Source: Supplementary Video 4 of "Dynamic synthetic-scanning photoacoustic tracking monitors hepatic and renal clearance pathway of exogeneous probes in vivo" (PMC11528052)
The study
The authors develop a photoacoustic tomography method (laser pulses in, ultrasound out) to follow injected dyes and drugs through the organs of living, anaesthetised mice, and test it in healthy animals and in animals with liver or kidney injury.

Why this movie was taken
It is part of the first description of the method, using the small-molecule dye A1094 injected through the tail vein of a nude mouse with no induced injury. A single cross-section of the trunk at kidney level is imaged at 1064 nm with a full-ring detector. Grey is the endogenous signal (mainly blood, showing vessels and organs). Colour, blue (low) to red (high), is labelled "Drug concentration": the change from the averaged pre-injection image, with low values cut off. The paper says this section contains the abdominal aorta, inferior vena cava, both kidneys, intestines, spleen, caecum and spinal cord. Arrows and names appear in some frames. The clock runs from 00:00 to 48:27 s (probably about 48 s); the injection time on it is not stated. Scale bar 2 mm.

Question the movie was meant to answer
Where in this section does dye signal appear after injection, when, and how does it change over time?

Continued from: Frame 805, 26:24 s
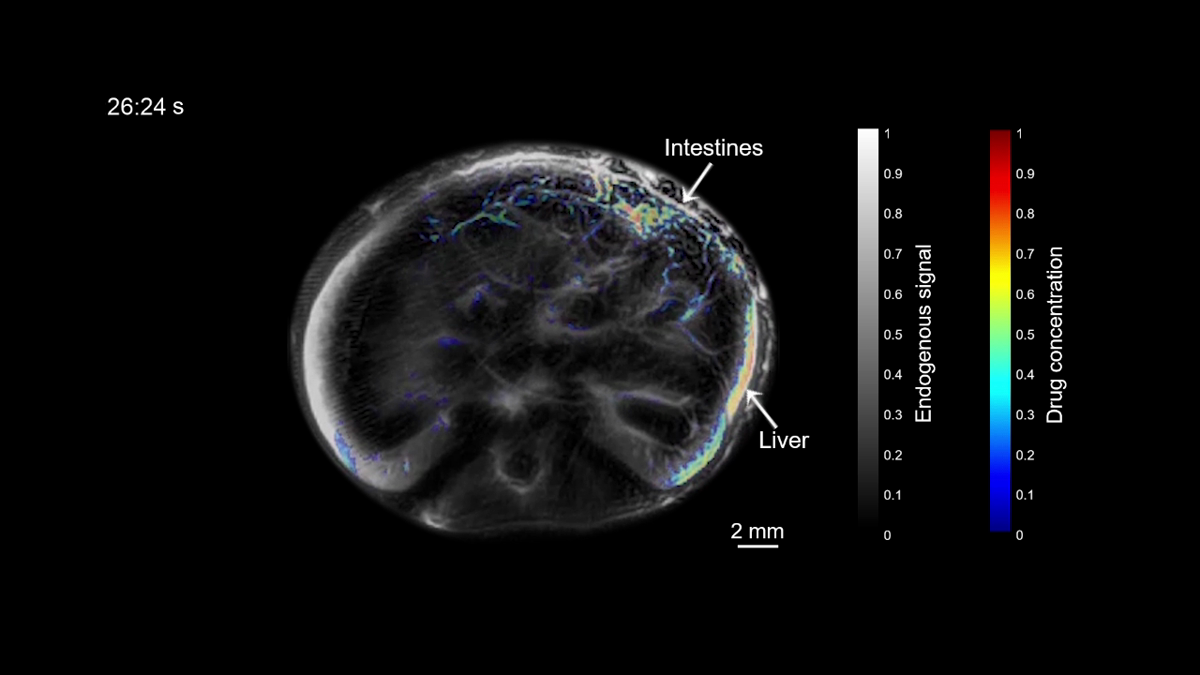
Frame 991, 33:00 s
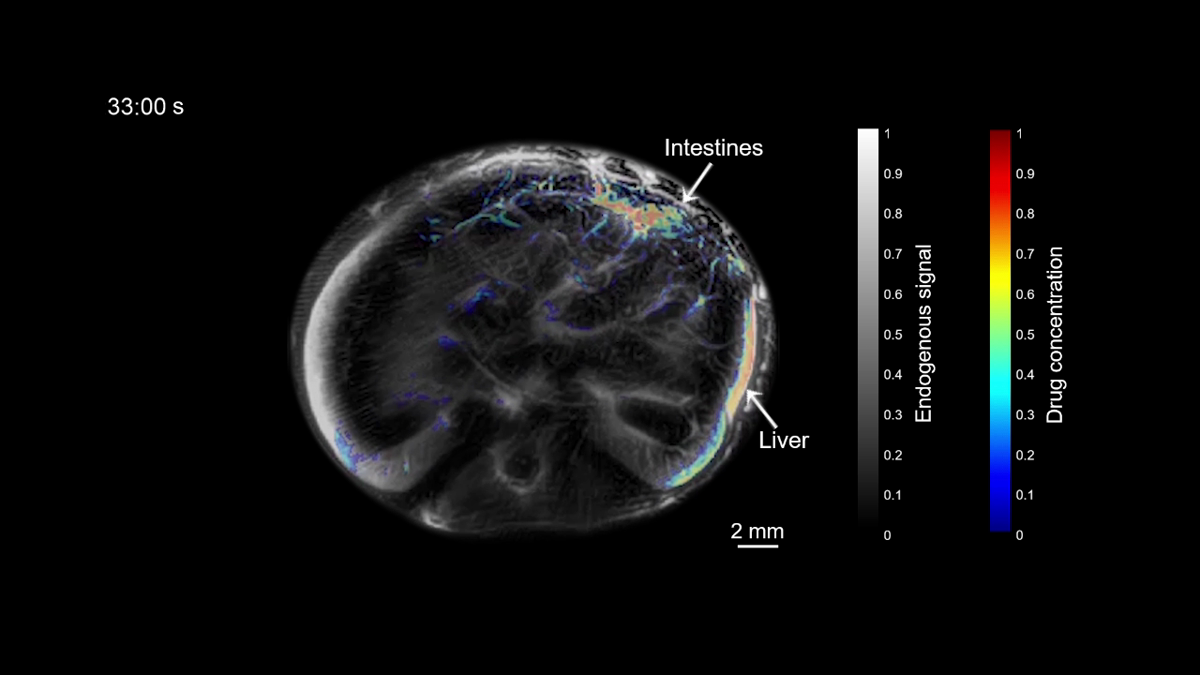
The liver strip rises once more, then reaches a plateau. It peaks near 28 s, eases until about 30.5 s, recovers by 32 s, and ends somewhat stronger than at 26.8 s. With the labelled aorta below the cutoff, this fits dye held in sinusoids, perhaps with some hepatocyte uptake. Swings of this size over several seconds still look like sliding of the lobe, so net gain cannot be claimed.

The left renal cortex strengthens steadily, nearly doubling its weak outer patch by 33 s. This continues across several breaths while the tissue around it dims rather than brightens, so slow return of dye to cortical blood, or binding there, is possible. A small slide of the bright spleen-side edge could also produce it. The band over the right kidney fluctuates without gain. Specks near the left kidney's inner margin fade and return, so they do not show filtration.

The intestinal signal collapses for a moment at 28.2 s with a breath, then spreads into a broader, stronger patch from about 30.5 s, with renewed dips near 32.5 s. Blood pooling in the gut wall could contribute, but the loops changed shape as it formed, so displacement remains likely. Bile-borne dye is improbable, since hepatobiliary delivery to the gut usually takes minutes.

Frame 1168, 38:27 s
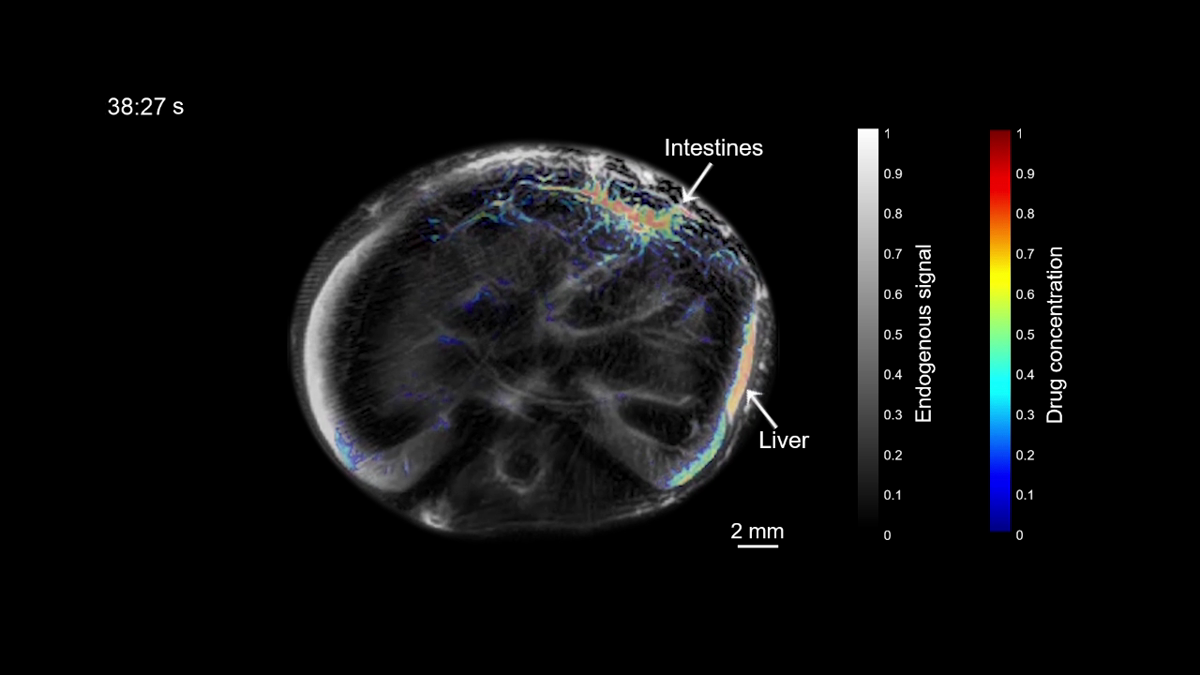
The liver keeps its signal, probably held A1094, on a plateau: the right-flank strip swings by about a fifth over these six seconds without a trend, with the labelled aorta still below the cutoff. This suits a slow phase in which dilute dye recirculates while the liver retains it, in sinusoids or perhaps hepatocytes. The strip's ventral end pulls back slightly at 38 s as the adjacent gut loops change shape, so the lobe probably slid rather than lost dye.

The intestinal patch contracts briefly near 34.5 and 35.8 s, spreads broadly by 36.8 s, and then stays about a third larger than before, extending along a loop margin by 38 s. Capillary filling would not reverse within a second, so loop movement drives the swings; the larger level afterwards could be wall perfusion or loops resettled off their baseline position. Deeper gut vessels stay weak.

The left renal cortex continues its slow strengthening through these breaths. Dye returning in recirculating blood, or collecting in cortex, is possible, but the gain lies along the edge facing the presumed spleen, where a slow slide would also show. The right-kidney band persists without gain, and nothing progresses inward to suggest filtration.

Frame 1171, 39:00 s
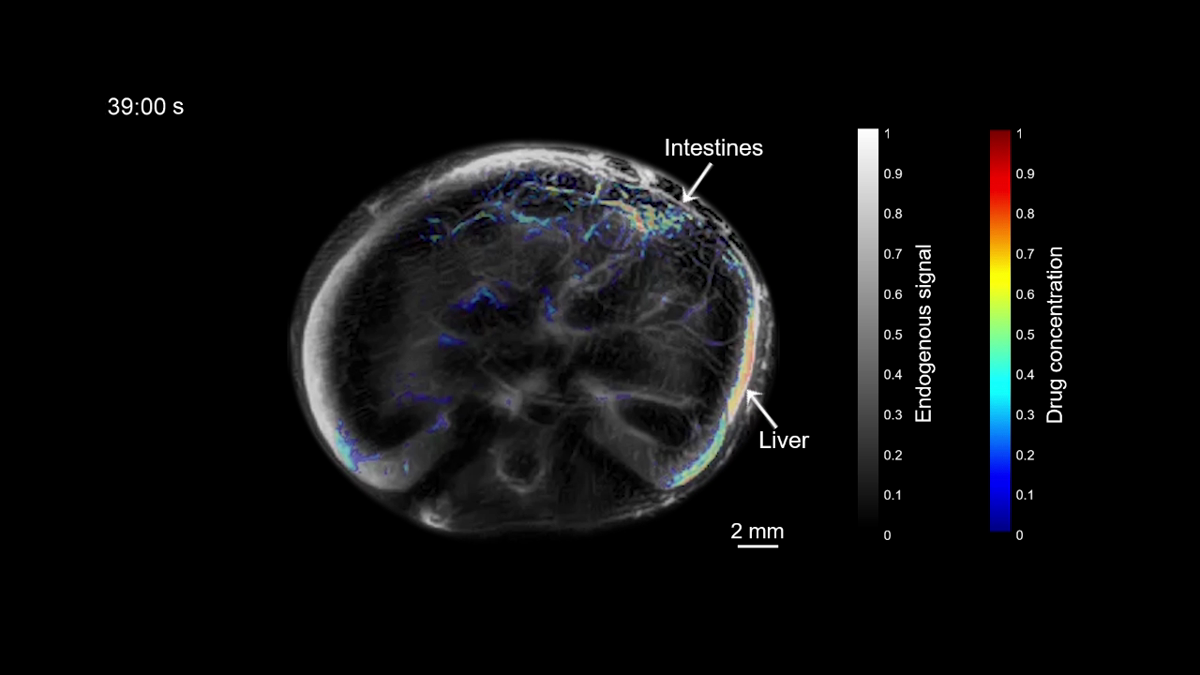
The abdominal wall and gut have shifted abruptly, probably with a breath, while the dye's distribution among organs has not measurably changed. In a fraction of a second the intestinal patch breaks from a broad, strong band into a narrow core and scattered fragments, as the ventral loops and wall take new outlines and different branching vessels come into view beside the right-sided loop. Blood could not clear dye from the gut wall that fast, so much of the lost signal was probably mismatch with the baseline. The surviving core may include dye in wall vessels, but it too lies among moving loops.

The liver keeps a strong strip, and its ventral end regains weak signal, supporting my view that the lobe slid rather than lost dye at 38 s. Both kidney rims are nearly unchanged, so this movement disturbs the dorsal organs least. A central gut vessel gains weak signal, too briefly to count as filling.

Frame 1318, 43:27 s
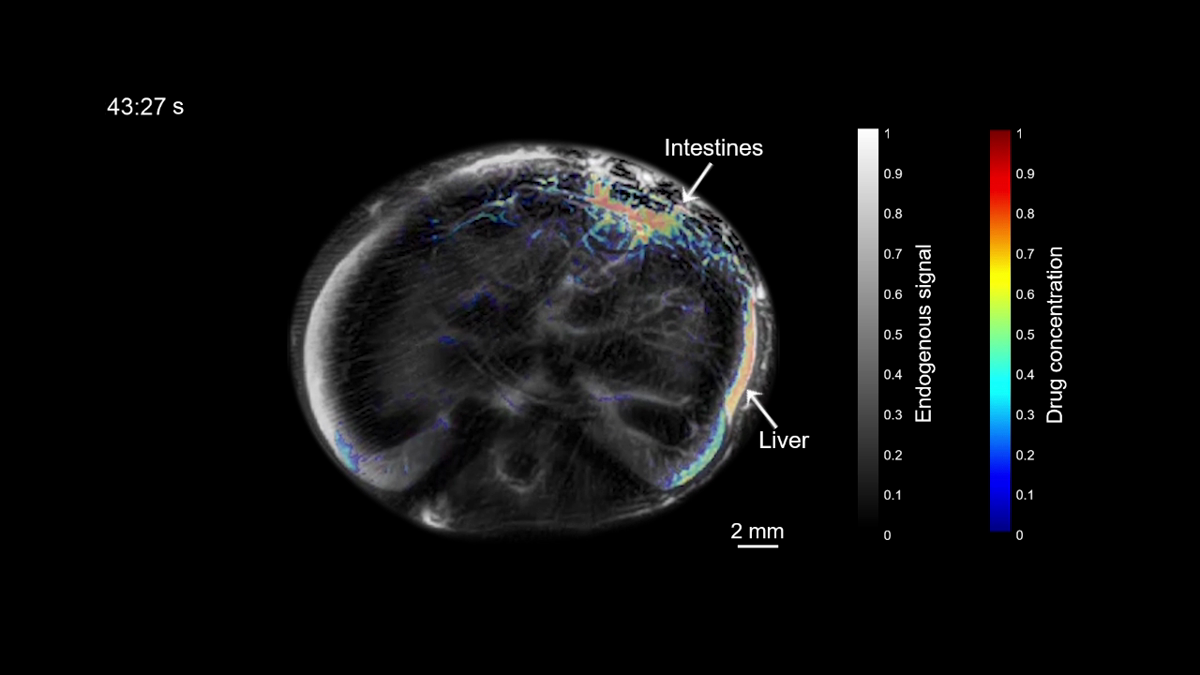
The liver keeps its plateau of probable A1094, and the intestinal signal has returned, so the loss at 39 s was displacement rather than clearance. The patch is rebuilt in about 0.1 s, far too fast for capillary filling, and stays strong for four seconds. At 43.2 s another breath collapses it to about a third for an instant, while the left renal rim doubles and signal runs along the kidney's inner edge; both revert just as fast. Movement can therefore create renal signal too, which weakens my 39 s view that it disturbs the dorsal organs least.

The patch's persistence between breaths leaves room for dye in gut-wall or abdominal-wall vessels, but loops resting off their baseline position would also give lasting signal. By 43 s it spreads along the right ventral margin and branches around a loop, without a clear steady rise in the core.

Vessels of the right-sided gut loop gain signal near 41 s, then lose most of it as their outline changes. The central gut vessel kept its signal to about 43 s, longer than I allowed, but then weakens too. Both probably move relative to the plane and baseline, though they may carry recirculating dye.

Outside the breath the left renal cortex keeps its patch and the right-kidney band fluctuates, with no inward progression; the labelled aorta remains below the cutoff.

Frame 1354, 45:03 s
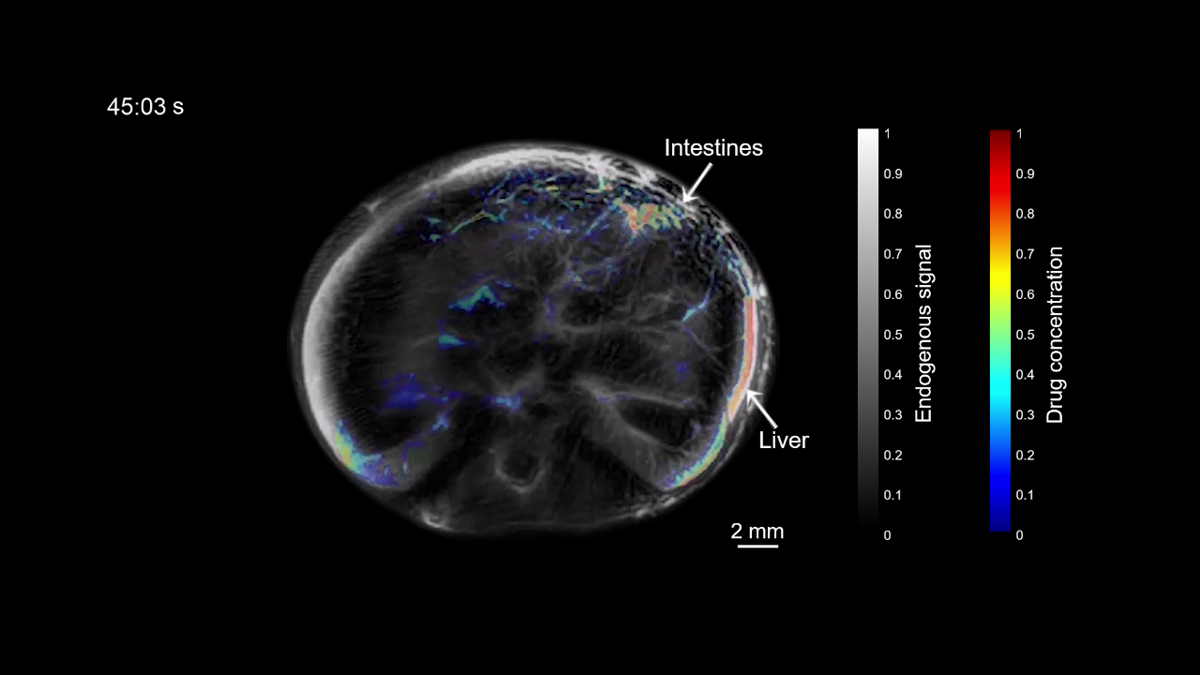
A breath has probably shifted the organs again, so the sudden change in signal reflects tissue position more than new dye delivery. For about a second the liver plateau and intestinal patch hold nearly steady. Then, within about 0.1 s, the patch shrinks to a core, the liver strip strengthens slightly, and the left renal rim more than doubles. Weak signal also spreads deep to the presumed spleen, strengthens in central gut vessels and appears near the great vessels. Blood flow could not load some organs and clear another that fast.

This repeats the pattern of the breath at 43 s and extends it to deeper tissue. The left-sided patches resemble those that came with movement at 8 to 9 s, so part of the left cortical thickening I read as filling then may also have been displacement.

A vessel of the right-sided gut loop brightens before the breath and keeps its signal through it. Recirculating dye in a mesenteric branch is plausible, though slow loop motion could do the same.

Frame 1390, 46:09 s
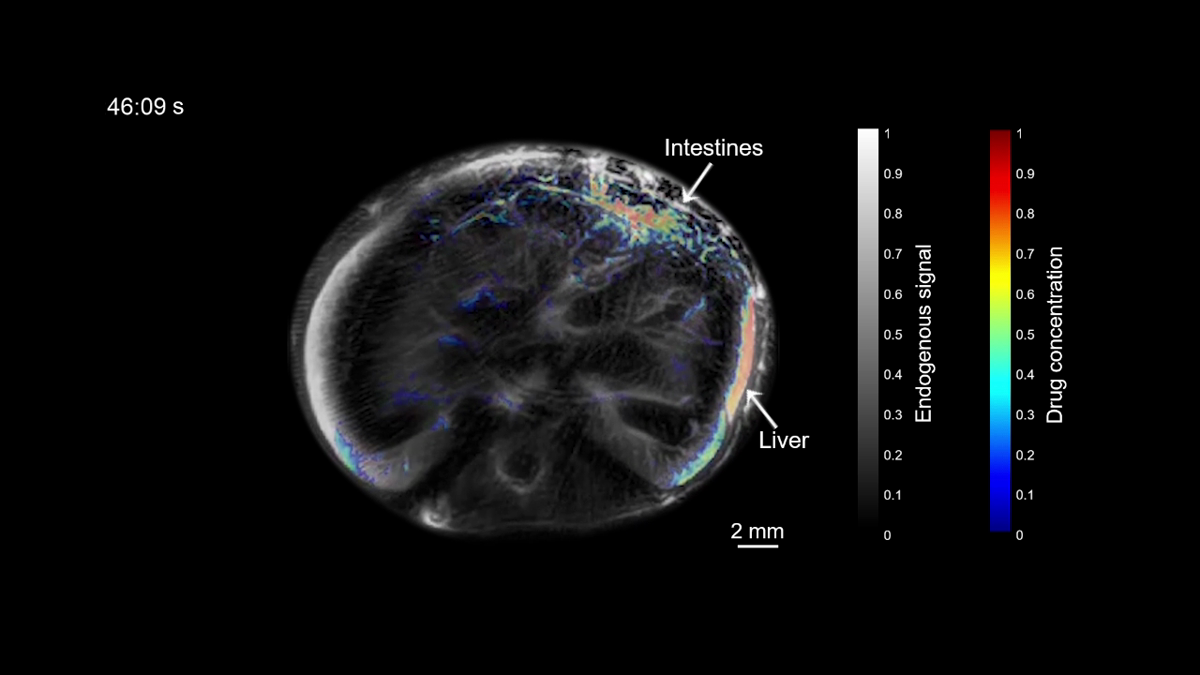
The organs are settling back after the probable breath, and the largest changes reverse with them, which supports displacement rather than new dye delivery at 45 s. Within about 0.1 s the left renal rim falls to half and the patches deep to the presumed spleen and in central gut vessels drop by more than half, while the intestinal patch re-extends along the ventral loops.

The return is incomplete. The intestinal patch shrinks again near 45.4 s and regains a broad, strong band only by 46.3 s. The deep patch and central gut vessels partly restrengthen over the same second, and the left rim stays slightly above its level before the breath. Tissue resting in a slightly different position would explain this better than dye moving between organs.

The liver keeps its strip throughout, so its signal does not depend on one breathing position, although it strengthens by about a third over this second, too fast for uptake to be the likely cause. The right-kidney band only fluctuates, and the labelled aorta shows no clear return of dye.

The right-sided gut vessel shortens as its loop shifts, with little net loss, so neither dye in it nor motion is excluded.

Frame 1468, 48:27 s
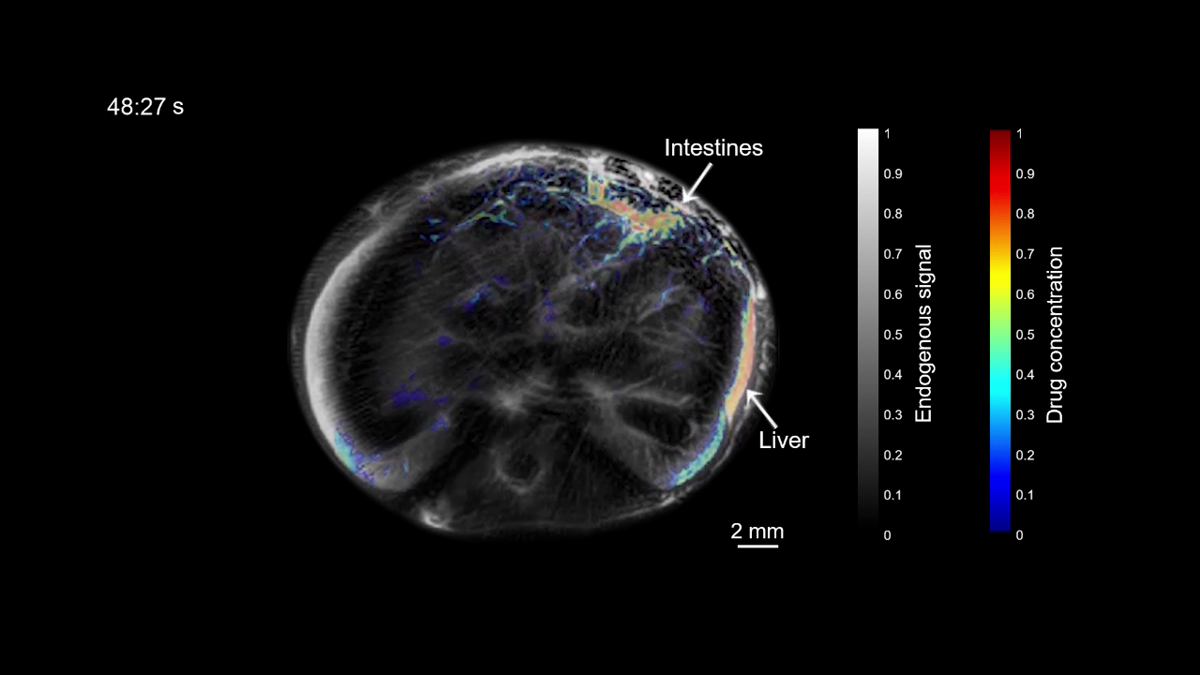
The liver strip ends the movie still strong, most simply because the organ is holding A1094. It stays strong through another displacement of gut and ventral wall, and the labelled aorta remains below the cutoff. This fits retention in sinusoids, perhaps with hepatocyte uptake, which this short recording cannot separate.

The gut had not settled, as I suggested at 46 s. Near 47 s the intestinal patch halves as the loops change outline, then largely rebuilds within about 0.1 s, again too fast for clearance and refilling. A branch along a loop margin is clear by 48 s, then shortens. The recurring core leaves room for dye in wall vessels, but a lasting mismatch with the baseline could also produce it.

The left renal cortex loses about a third of its rim after this movement and regains it by the end, and the right-kidney band weakens slightly, without inward progression. A faint patch deep to the presumed spleen returns, but it has moved with breathing before. The movie therefore supports early vascular arrival followed by probable liver retention; it shows neither urinary nor biliary excretion.

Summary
A1094 first appears in the great vessel labelled abdominal aorta, which brightens from 5.2 s, crosses the cutoff at 5.4 s, weakens after 7.5 s and falls below it at about 18 s. Dye then appears in the outer cortex of both kidneys between about 8 and 9.5 s, probably in cortical blood, although movement exaggerates its extent; the right rim vanishes abruptly with a breath at 11 s. The liver strip becomes clear from 14.4 s, later than the kidneys, as expected for an organ fed mainly by portal blood, and rises to an uneven plateau from about 28 s. This fits sinusoidal pooling with possible hepatocyte uptake, but unmarked right body wall brightens in parallel while the left dims, so lighting or position may inflate it. The left cortex fades until about 23 s, then slowly strengthens to a level held from about 40 s. Intestinal signal grows overall but collapses and rebuilds within about 0.1 s with breaths. No dye visibly progresses into renal medulla.

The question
The movie answers this partly. The order labelled aorta (5.4 s), renal cortex (8 to 9.5 s), liver (14.4 s) is reasonably supported: the 9:12 frame shows the vessel and both cortices without a clear liver strip, while 26:24, 39:00 and 48:27 show lasting liver signal with no clear dye in the vessel. Later change is mainly vessel loss, liver retention and a slow left-cortical gain. Renal time courses are uncertain, especially on the right. Intestinal timing is unclear because motion against the baseline creates signal too. If the aorta label is right, no convincing filling was seen in the vena cava; none was seen in spleen or spinal cord, and the caecum was not identified. Excretion is not shown, and signal below the cutoff is invisible.

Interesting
1. The vessel labelled aorta lies right of the midline and of its bright neighbour, where the vena cava normally runs (in people, PMC6983968). It also fills about 3 s before the kidneys. In the companion movie at liver level (Supplementary Video 3), the vessel labelled aorta also fills first, and the one labelled vena cava, which lies against the spine, starts to rise about 4 s later. Direct venous inflow from the tail would fit both movies, with the spinal neighbour as the aorta (moderate confidence). Against it, that neighbour never gains lasting dye here, perhaps because its strong blood signal hides it. Flow direction or oxygenation in the two vessels would decide.

2. The liver retains signal after the labelled aorta loses it. Sinusoidal pooling could suffice; binding or uptake by hepatocytes or Kupffer cells would imply real extraction (retention fairly likely, cell type unknown). A1094 also absorbs more strongly when its molecules aggregate in carriers (PMC6469237), so signal need not track amount. Longer imaging with timed blood samples, a strictly intravascular dye, and dye localisation in liver sections with cell markers would separate these.

3. The two kidneys diverge: the left fades and slowly regains signal, while the right vanishes at 11 s and later forms a band that follows the liver only loosely. Displacement with overlying liver is more likely than unequal perfusion (moderate confidence). The left gain could be cortical retention or a slow slide of the spleen-side edge. Respiratory gating, adjacent sections and separately segmented curves would test this.

4. The presumed spleen never crosses the cutoff despite normally rich perfusion, and its endogenous signal falls by about a third. A dye gain could be hidden under that fall (low confidence, including in the organ's identity). Unthresholded, motion-corrected curves, multiwavelength unmixing and dye measurement in excised spleen would help.

